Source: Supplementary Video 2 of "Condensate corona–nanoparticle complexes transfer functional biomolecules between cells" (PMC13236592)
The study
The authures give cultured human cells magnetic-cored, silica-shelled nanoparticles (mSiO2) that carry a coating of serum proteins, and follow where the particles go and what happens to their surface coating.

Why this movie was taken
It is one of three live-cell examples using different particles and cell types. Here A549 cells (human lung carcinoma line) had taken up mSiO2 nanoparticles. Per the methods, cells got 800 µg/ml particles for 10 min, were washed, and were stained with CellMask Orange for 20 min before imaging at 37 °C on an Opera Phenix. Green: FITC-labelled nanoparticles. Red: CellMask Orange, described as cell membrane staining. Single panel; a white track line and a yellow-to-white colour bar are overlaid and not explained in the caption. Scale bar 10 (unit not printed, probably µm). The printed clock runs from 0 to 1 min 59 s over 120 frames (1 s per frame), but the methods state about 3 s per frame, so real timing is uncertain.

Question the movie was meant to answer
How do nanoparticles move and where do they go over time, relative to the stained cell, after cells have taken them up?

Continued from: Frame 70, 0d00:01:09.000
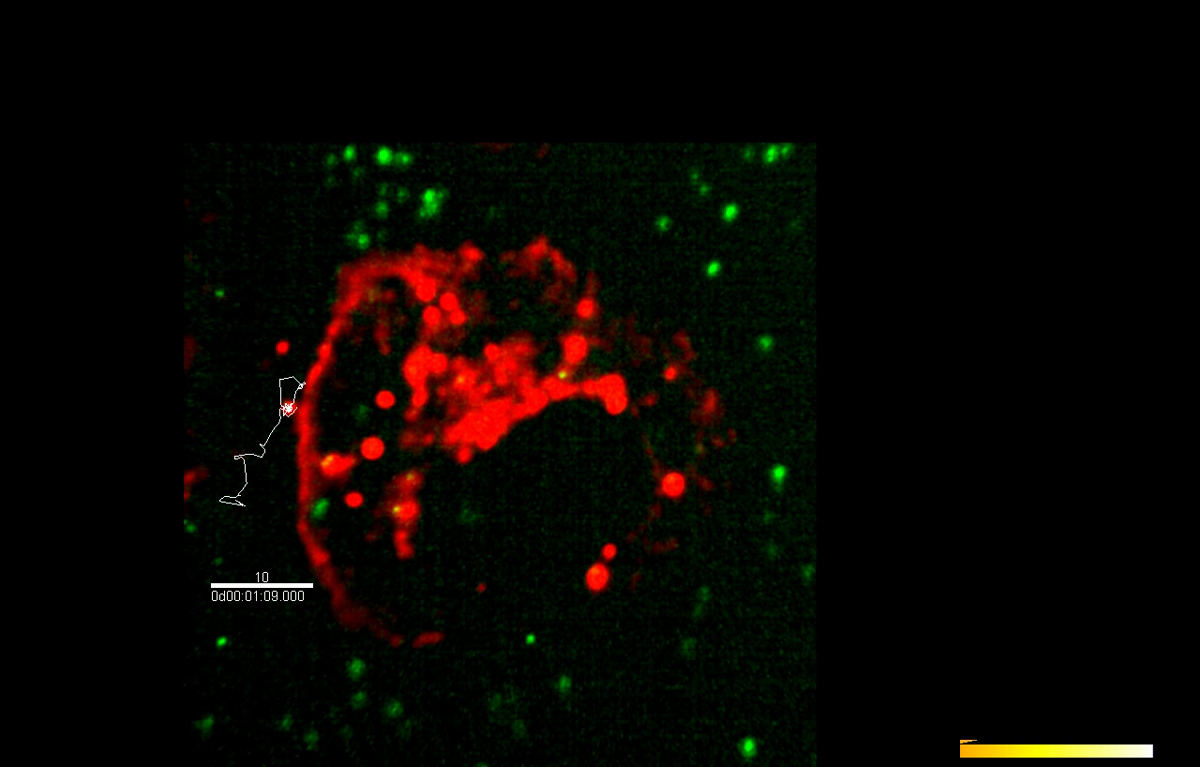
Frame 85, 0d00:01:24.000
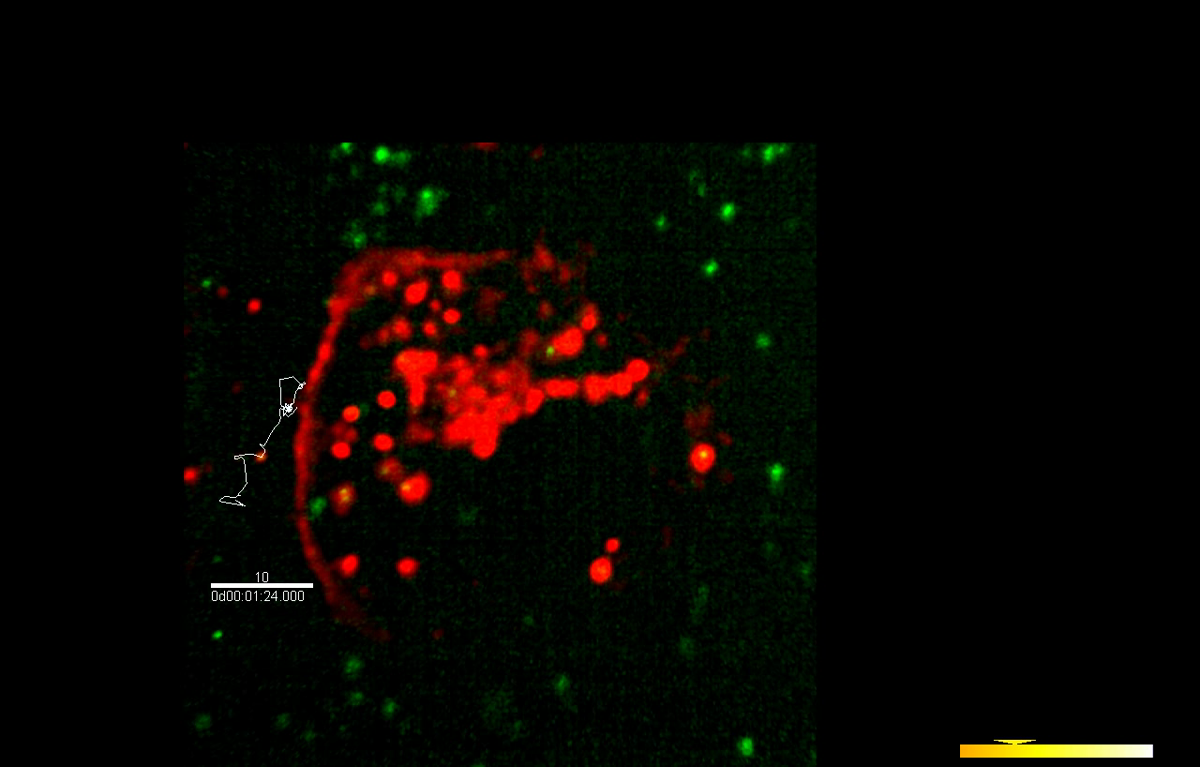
The tracked particle now parts from the cell, the clearest outward event so far. From 74 s it leaves the outer edge, creeping at first and moving faster after 79 s, until it lies about 5 µm away at 84 s. CellMask stays with it, whereas particles lying free outside carry almost none, so it probably wears cell-derived membrane, as a shed or exocytosed package would; other cells release nanoparticles inside extracellular vesicles (PMC8895114). The space it crosses shows no detectable dye, so motor transport through a neighbouring cell or thin extension lacks direct support but is not excluded. Its earlier passage through the plasma membrane was never seen, so release from inside is likely rather than shown.

Beside the nucleus, the disputed two-particle body sheds a dye-only vesicle by 74 s and ends as two separate compartments, each with a particle. This favours docked neighbours over a fused lumen, though fission remains possible. At the crescent's tip, the packed arm stretches outward into a string of distinct vesicles, so not all the vesicles gathered there had fused.

Beyond the nucleus, one compartment travels about 4 µm, mostly after 76 s, and its particle reappears at its centre, strong support for enclosure. The lower doublet touches again, then separates.

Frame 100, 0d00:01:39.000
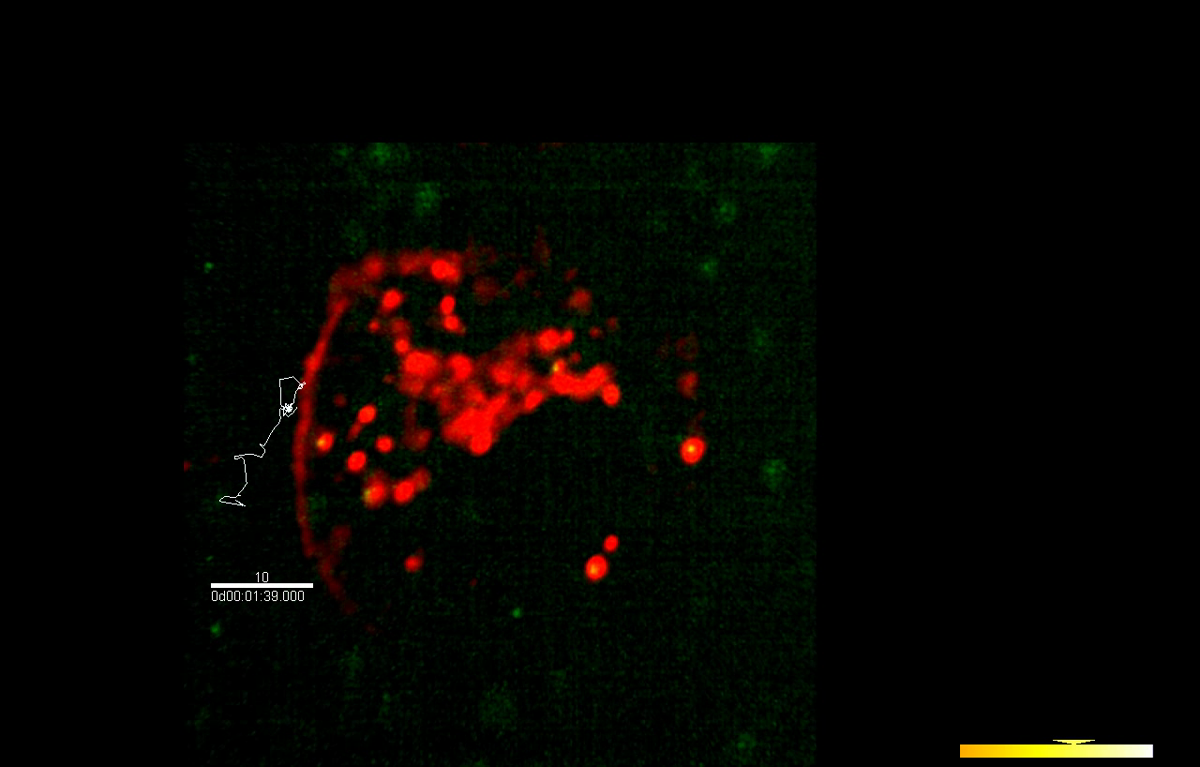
The cell is reeling its vesicle arm back toward the crescent. Until about 93 s the arm stays extended and its end vesicle separates; the end then draws in roughly 3 µm by 97 s, and the string repacks. Stretching followed by recoil suits opposing motors or linked vesicles under tension, with no fusion needed. A particle beside the group just above shifts about 1.5–2 µm and overlaps the arm by 97 s, probably by docking of its carrier.

Nearer the edge, the pair-bearing compartment and another loaded one close from about 7 to 3 µm, mostly before 93 s, and abut. Another, tracked less certainly between neighbours, moves outward to the plasma membrane, so loaded compartments still travel both ways. Beyond the nucleus, both larger compartments show particles within their dye, supporting retention in membrane.

The tracked particle moves farther from the cell in bursts: it pauses until 89 s, runs about 3 µm by 92 s, pauses again and reaches the line's far bend by about 98 s. Its dye is last clear near 97 s, while the particle itself remains faintly visible. Irregular steps in an apparently dye-free space suit a membrane-bound particle drifting or loosely held outside the cell at least as well as motor transport.

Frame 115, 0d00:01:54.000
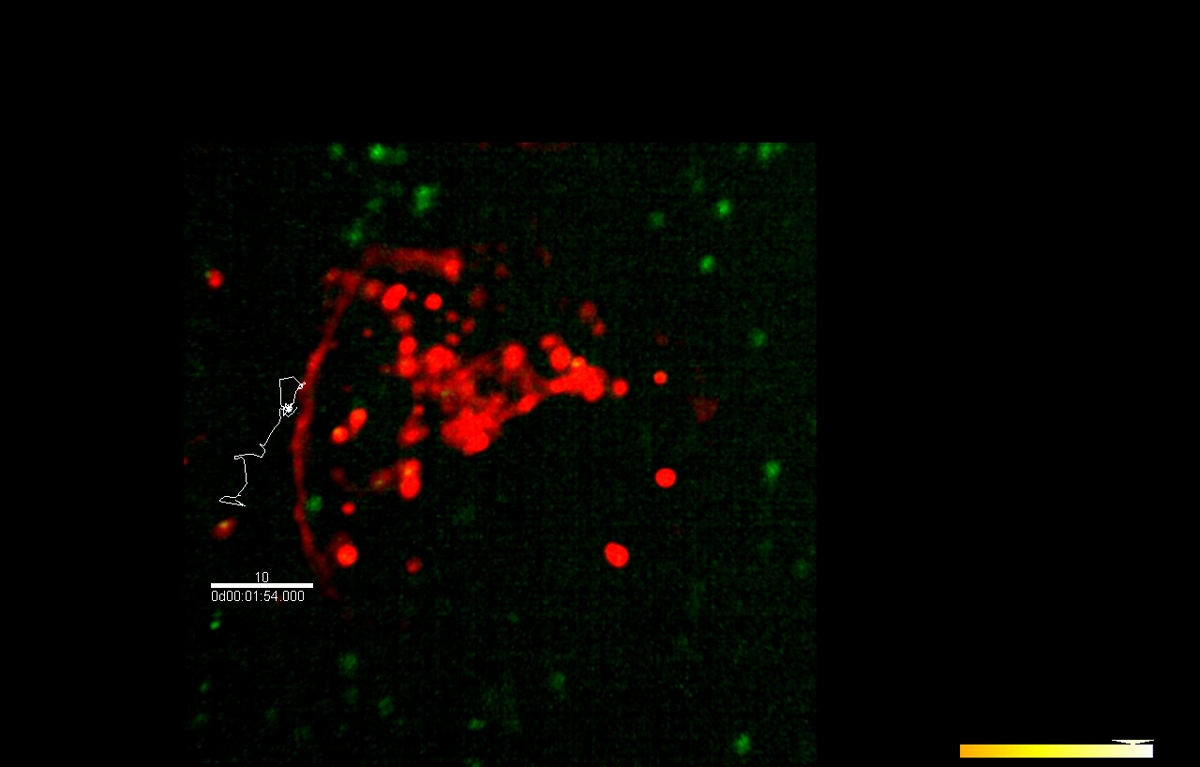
The cell undoes the docking near its edge and sends loaded cargo outward. Of the two particle-bearing compartments that had abutted, the pair-bearing one leaves the other and travels about 6 µm along the inside of the plasma membrane, some 4 µm of it between 106 and 109 s; its partner stays beside the nucleus. Such a burst suits motor-driven transport. The compartment that had reached the plasma membrane reverses about 2 µm and abuts a neighbour.

Beyond the nucleus, the upper compartment moves about 4 µm, over half of it between 108 and 109 s, and the lower doublet becomes one rounded body by about 111 s. Fusion is possible, but overlap preceded separation there before. Both lose sight of their particles, more likely through focus than release, since earlier losses reversed.

The crescent's arm briefly parts, then repacks while a small vesicle creeps roughly 3 µm toward it. Outside, the tracked particle reaches the end of its line by 103 s as a faint spot without visible dye, then is lost. From 107 s a dye-bearing body with particle signal appears a few µm farther on. It may be the same object returning to focus, so further dispersal is possible but unproven.

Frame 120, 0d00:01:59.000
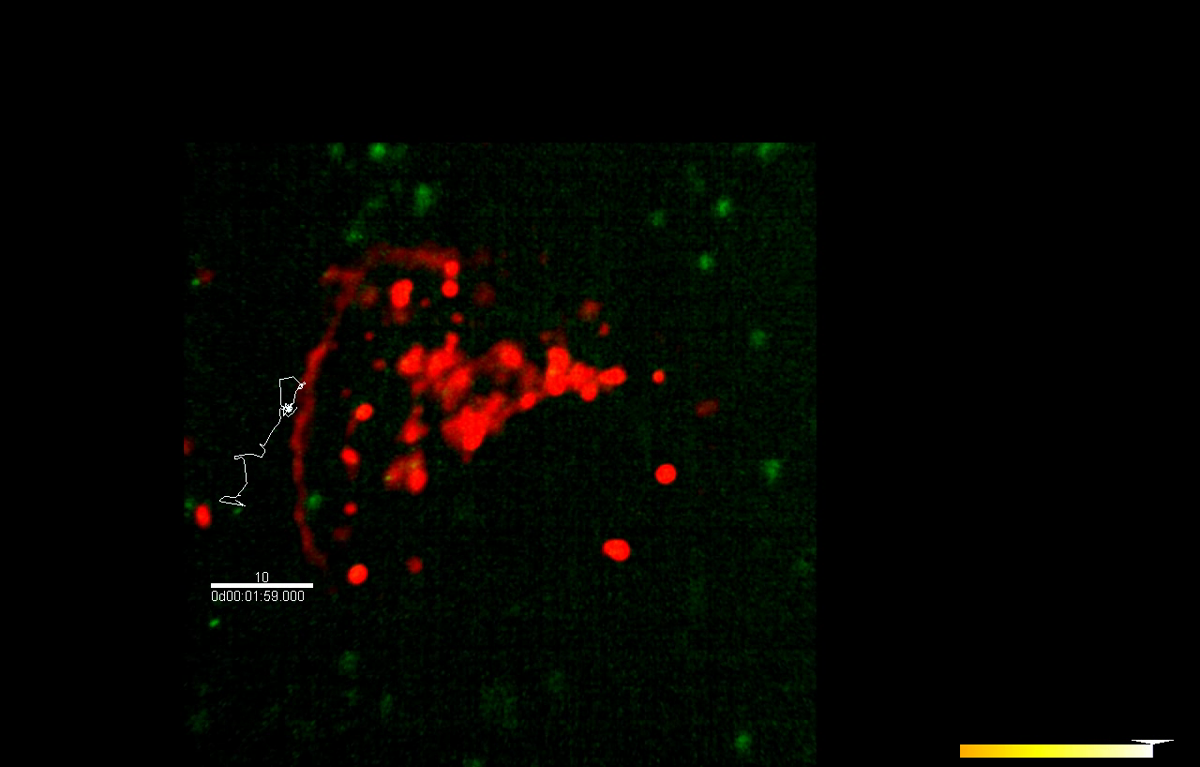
The cell ends the movie still shuttling cargo both ways. Near its edge, two touching compartments, the lower with a visible particle at first, separate from about 2.5 to 4.5–5 µm, mostly by 116 s. Faint dye lingers between them, probably a membrane tether or small vesicles. Opposing motors could be pulling docked or dividing compartments apart. The pair-bearing compartment creeps about 2 µm farther along the lower cell margin.

A particle in the crescent's arm moves about 2 µm inward with stained membrane as the arm repacks, again favouring enclosed cargo. Meanwhile a dye-only vesicle moves about 2 µm outward to the upper cell edge. The particle just inside the lower edge, without visible dye, barely moves, so it may be stuck at the surface or beneath the cell rather than carried.

Beyond the nucleus, the rounded doublet becomes two-lobed again, weakening the fusion I suggested. Beyond the track, the dye spot shifts about 2 µm without a clear particle, leaving its identity uncertain. Overall, the movie supports reversible vesicular transport inside the cell and one membrane-associated particle leaving its edge. It does not resolve the membrane step of that exit, lysosomal arrival or escape into the cytosol.

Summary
This A549 cell carries silica-shelled particles within a mobile population of CellMask-stained compartments, and one dye-bearing particle moves away from its edge. At 0 s the compartments crowd around the probable nucleus, and particle spots lie within two of them on its far side. By 9 s a loaded compartment has moved about 5 µm inward to a column beside the nucleus. Another, holding two particles, shuttles near the cell edge for most of the movie, pausing, running and reversing, as expected if opposing microtubule motors carry it, though motors and microtubules are unlabelled. The compartments dock repeatedly: a two-particle body beside the nucleus forms at 17–18 s, stretches by 30 s, recoils by 40 s and is two compartments by 84 s. A vesicle arm extends along the nuclear rim by 84 s and draws back by 97 s. Outward traffic continues late, including a 6 µm run before 114 s. The tracked particle lies at or just outside the cell edge until 74 s, then moves 5 µm away by 84 s and about 10 µm by 103 s, with dye until about 97 s. Real times may be about three times longer; the fastest run, 5 µm in one frame, fits that slower clock better.

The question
Partly answered. Many particles inside the cell move with stained membrane, in both directions and in bursts, which supports vesicular transport over free diffusion. The best support is the loaded compartment hauled inward by 9 s, the far-side compartment, whose particle stays within the dye as it moves, and the edge compartment, probably the same one throughout, whose two particles stay together at 8, 17, 32, 50, 85 and 104 s. A few immobile particles near the edge lack visible dye, and the saturated crescent hides enclosure. Net delivery to the nucleus was not measured. For exit, the tracked particle crosses a space without detectable dye while carrying dye itself, unlike the free particles outside. That favours release of a membrane-associated particle, but its passage from inside to outside was not seen. Uptake, lysosomal arrival and escape into the cytosol are not shown. By 119 s few particles are visible, but those outside fade too, so bleaching or focus may explain this.

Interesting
First, the tracked particle leaves with CellMask on it (74–97 s). It may be a particle expelled inside a vesicle, as reported for other nanoparticles (PMC8895114), a piece of shed membrane, or cargo in an extension too thin to see. In other work A549 cells lost about 90% of their polystyrene nanoparticles over 24 h (PMC6861930). I am confident of the departure and the dye, unsure of the route. Add a pH-sensitive or membrane-impermeant quencher to time exposure to the medium, and label CD63 and actin.

Second, loaded compartments touch and part repeatedly (17–84 s beside the nucleus; 58–69 s near the edge; the far-side doublet until 119 s). This could be tethering or transient content exchange without full fusion. I am confident of the contact, unsure of exchange. Pre-load two differently labelled cargoes and image quickly in three dimensions, with and without Rab7 or HOPS depletion.

Third, the vesicle arm at the nuclear rim stretches and recoils (74–97 s). The vesicles may be linked, or may share a microtubule or endoplasmic reticulum contacts. The movement is clear; the mechanism is a guess. Label tubulin and endoplasmic reticulum, and add nocodazole or a dynein inhibitor.

